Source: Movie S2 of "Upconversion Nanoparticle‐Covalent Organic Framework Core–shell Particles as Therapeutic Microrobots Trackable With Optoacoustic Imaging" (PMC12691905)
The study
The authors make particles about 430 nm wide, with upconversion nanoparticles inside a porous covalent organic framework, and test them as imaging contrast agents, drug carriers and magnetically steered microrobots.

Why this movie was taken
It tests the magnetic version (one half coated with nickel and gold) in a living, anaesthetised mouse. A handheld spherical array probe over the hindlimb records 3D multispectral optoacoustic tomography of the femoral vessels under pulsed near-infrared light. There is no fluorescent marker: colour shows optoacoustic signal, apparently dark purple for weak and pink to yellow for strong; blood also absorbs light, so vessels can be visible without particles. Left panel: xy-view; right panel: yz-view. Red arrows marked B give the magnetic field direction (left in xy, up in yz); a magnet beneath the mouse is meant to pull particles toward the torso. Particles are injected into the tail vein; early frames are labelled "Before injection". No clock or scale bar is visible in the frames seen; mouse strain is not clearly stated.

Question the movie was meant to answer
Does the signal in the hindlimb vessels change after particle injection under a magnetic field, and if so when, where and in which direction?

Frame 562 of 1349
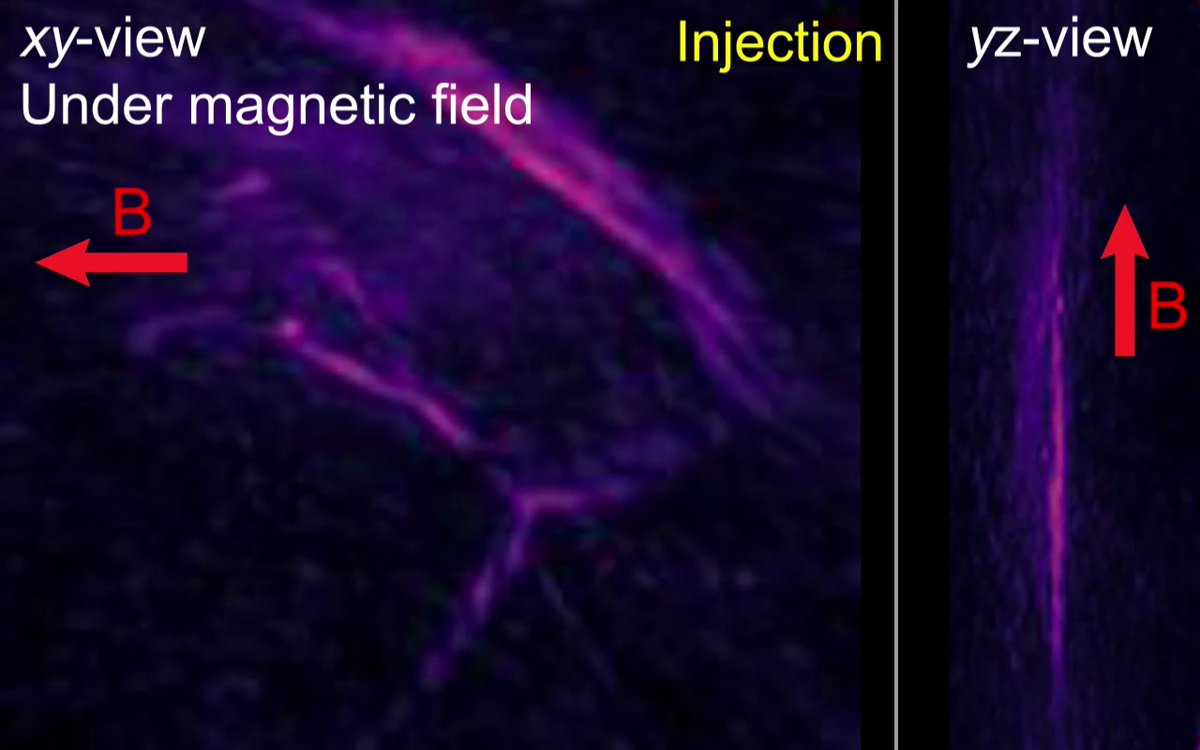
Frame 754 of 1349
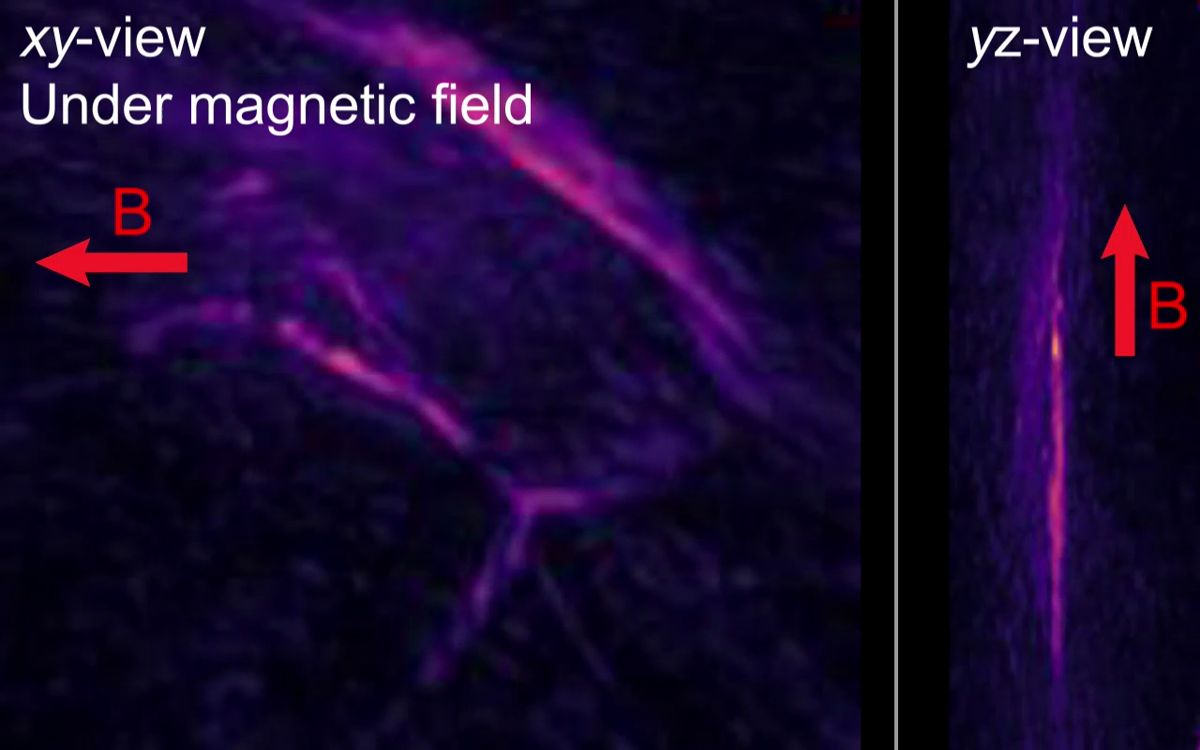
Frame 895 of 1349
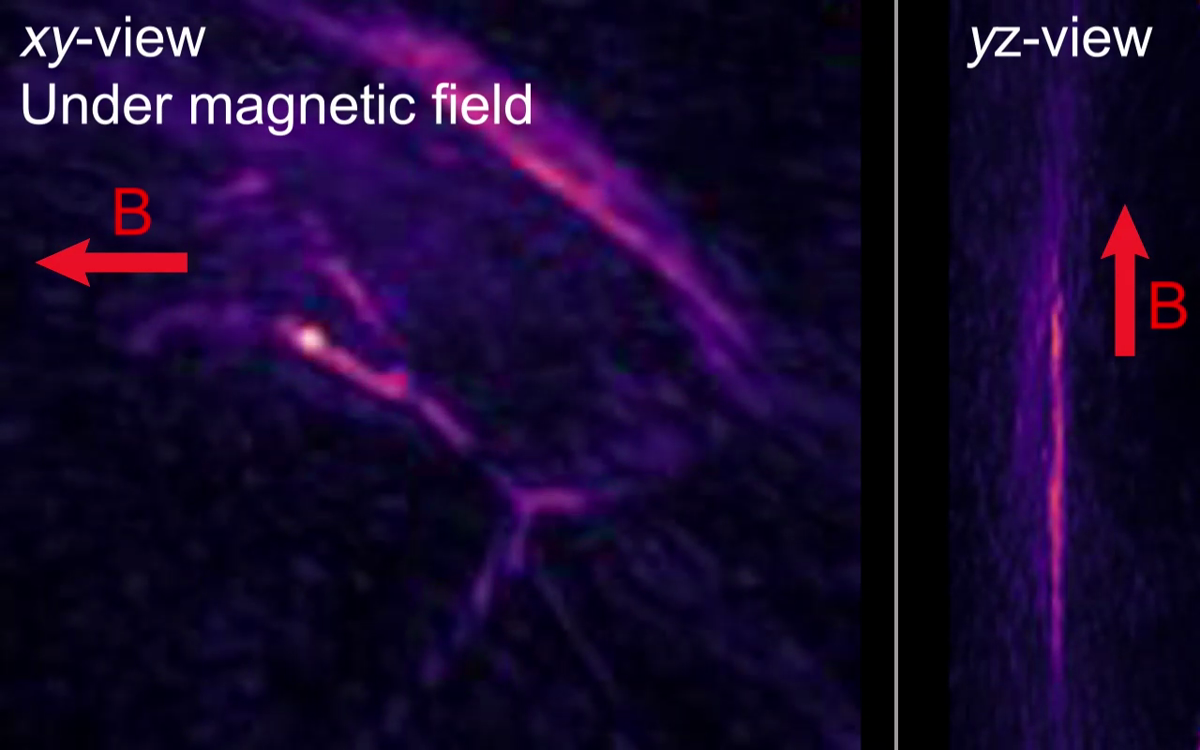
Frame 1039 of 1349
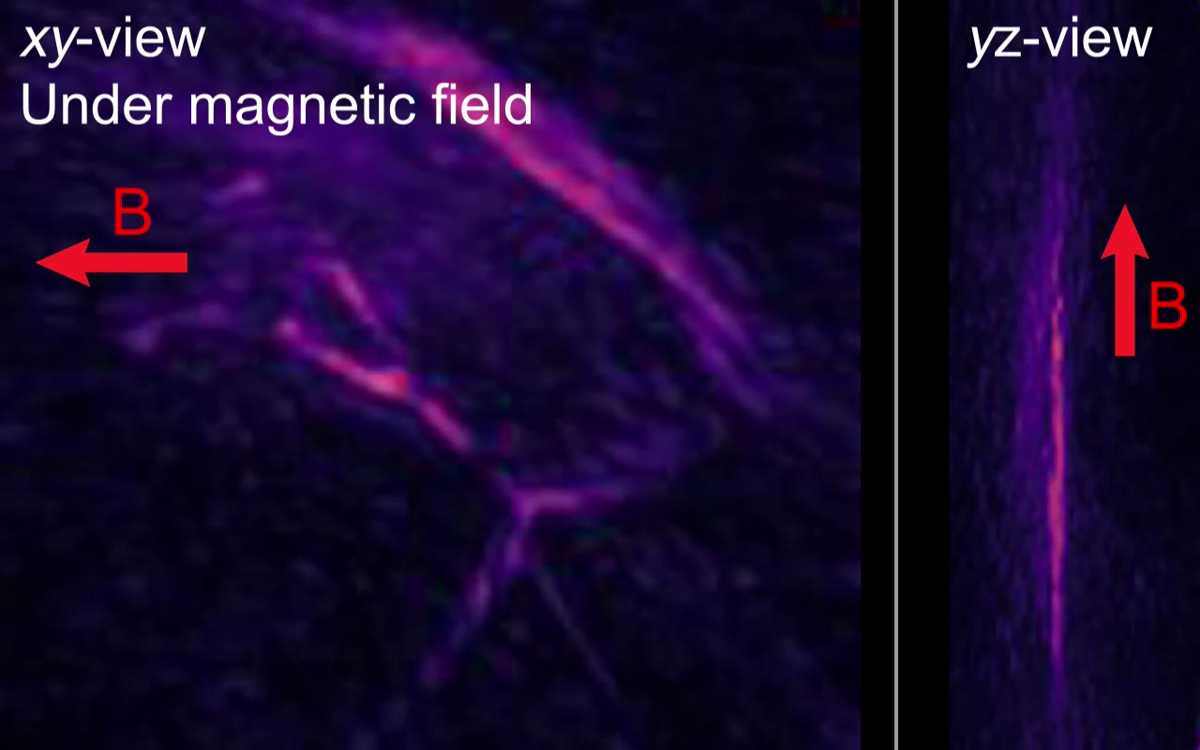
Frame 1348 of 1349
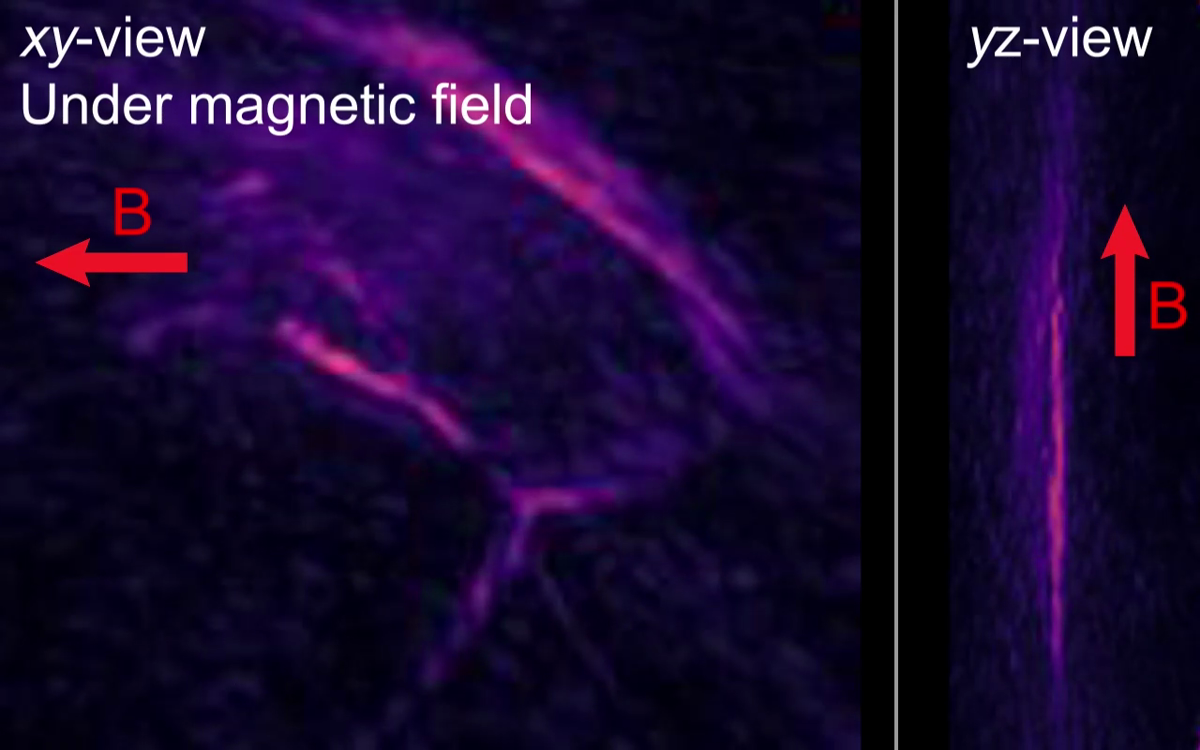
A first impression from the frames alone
Bursts run beside the blood-filled branch, not centred in it, which suggests an unseen companion vessel. In the kymograph, the bursts after injection sit on the side-strand edge of the steady haemoglobin band, which itself persists beneath them. If particles and blood shared one lumen, they should be centred together. A small artery beside a larger, darker vein would explain this: the vein would dominate the blood contrast while particles reveal the artery. This is inference, and the offset (about half a vessel width) is near the detail limit.

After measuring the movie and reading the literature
Particle flashes run beside the blood-filled branch
In one mouse leg, flashes from injected particles follow a line about half a resolved band-width to one side of the branch seen from its blood, which may mean that they travel in a neighbouring vessel the blood image did not separate.

What could not be tested comes first: there are no 3D volumes, oxygenation maps, Doppler or scale bar, the depth view does not separate the branch, and direction of travel is unreadable at this frame step. Everything here is one segment in one mouse.

The first reader saw, in a single kymograph, that flashes after injection sit to one side of the steady blood band. This is there. Before injection the ridge centre scatters by about 0.6 px. Afterwards 177 of 192 frames peak beyond three standard deviations on the side-strand side, and dim frames return most of the way. Subtracting the pre-injection mean puts the added signal 8.3 px from the blood centre (bootstrap 8.2-8.7), and a two-source fit is far better than one centred source. Raw colour channels agree. If the display is a maximum projection the residual is inflated, so I take 4-8 px, against a band mostly 18-20 px wide.

Strong flashes were also localised singly. All 389 lie beside the branch on the same side, with none before injection, and they join the side strand in one V. Weaker maxima are less one-sided (71-96%). The distal trunk has no strong flashes but 118 weak ones, 91% on the opposite side. That could be a companion crossing over, a small shift of the ridge, or an imaging effect.

An unresolved neighbouring vessel is the best reading (about 58%). One-lumen streaming is disfavoured, because a half-lumen stream moves the peak only 1-5 px in simulation, but a thin wall stream reaches the lower measured range. A limited-view effect stays open: several other segments have smaller off-centre residuals, and residual offset grows with brightness at the torsoward end. The sagittal sinus in Movie S1, roughly centred where it is cleanest, speaks against a general offset but is another animal and region. The first reader's "small artery beside a larger vein" is not shown: arrival times do not separate the vessels.

The paper shows the bright segment in Fig 5e and says only that signal rises within femoral vessels and that particles are steered along the field; Fig S8 gives average signal in another experiment. That injected absorbers reveal vessels missing from the blood image is known from localisation optoacoustic tomography, PMC12160020. What is left is this instance, with a practical caution: the enhanced line should not be assumed to be the vessel seen beforehand, and a steering claim needs the flow direction in it.

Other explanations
1. Limited-view reconstruction or projection: blood shows mainly one edge of a vessel while sparse particles show elsewhere in the lumen, about 20%. For: such limited-view loss is described for this method (PMC12160020); off-centre residuals in other segments; side-lobes and negatives beside the trunk. Against: nearly centred in the Movie S1 sinus at y=330-360.
2. One lumen, particles in a stream along the side-strand wall (tributary stream or wall pull), about 17%. For: strong bursts begin where the side strand joins. Against: a half-lumen stream shifts too little; an outer-quarter stream (mostly 3-7 px, up to 8.5) does reach the lower part of the measured range, so it is not excluded. The offset normal points up and right, the drawn in-plane B left; a pull toward the magnet beneath the leg is untested.
3. Motion, colour scaling, compression, about 5%. Against: motion frames removed, dim frames return, raw channels agree. Compression block edges exist and may cut the burst ends near x=305.

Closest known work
Nearest: PMC12160020 (opened, passages): localisation optoacoustic tomography with injected microcapsules shows vessels missed in the haemoglobin image and discusses limited-view loss. Same principle; brain, testis, tumour, deliberate super-resolution. Left as new: only this instance, a lateral offset in a mouse hindlimb branch in this data set.
PMC10275987 (opened, passages): microdroplet localisation in mouse brain; no hindlimb in the passages read.
PMC13308621 (opened, passages): labelled blood cells tracked and magnetically held in mouse brain; no lateral offset in the passages read.
PMC13297732 (opened, passages): hindlimb MSOT after femoral artery cautery; no particles.
PMC12822537 (search listing only): magnetic microrobots with optoacoustic guidance.

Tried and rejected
Direction of travel: correlation vanishes within one kept step (3 file frames); lags uninformative. Artery-first arrival: not shown. Depth offset: not separable. "No bursts in the distal trunk": withdrawn as worded; true only for strong maxima. Companion crossing to the other side in the distal trunk: weak maxima fit it (-6.5 px) but so does a 1.2 px ridge shift; not claimed. Bootstrap failed first, then completed; summed-channel scan not repeated.

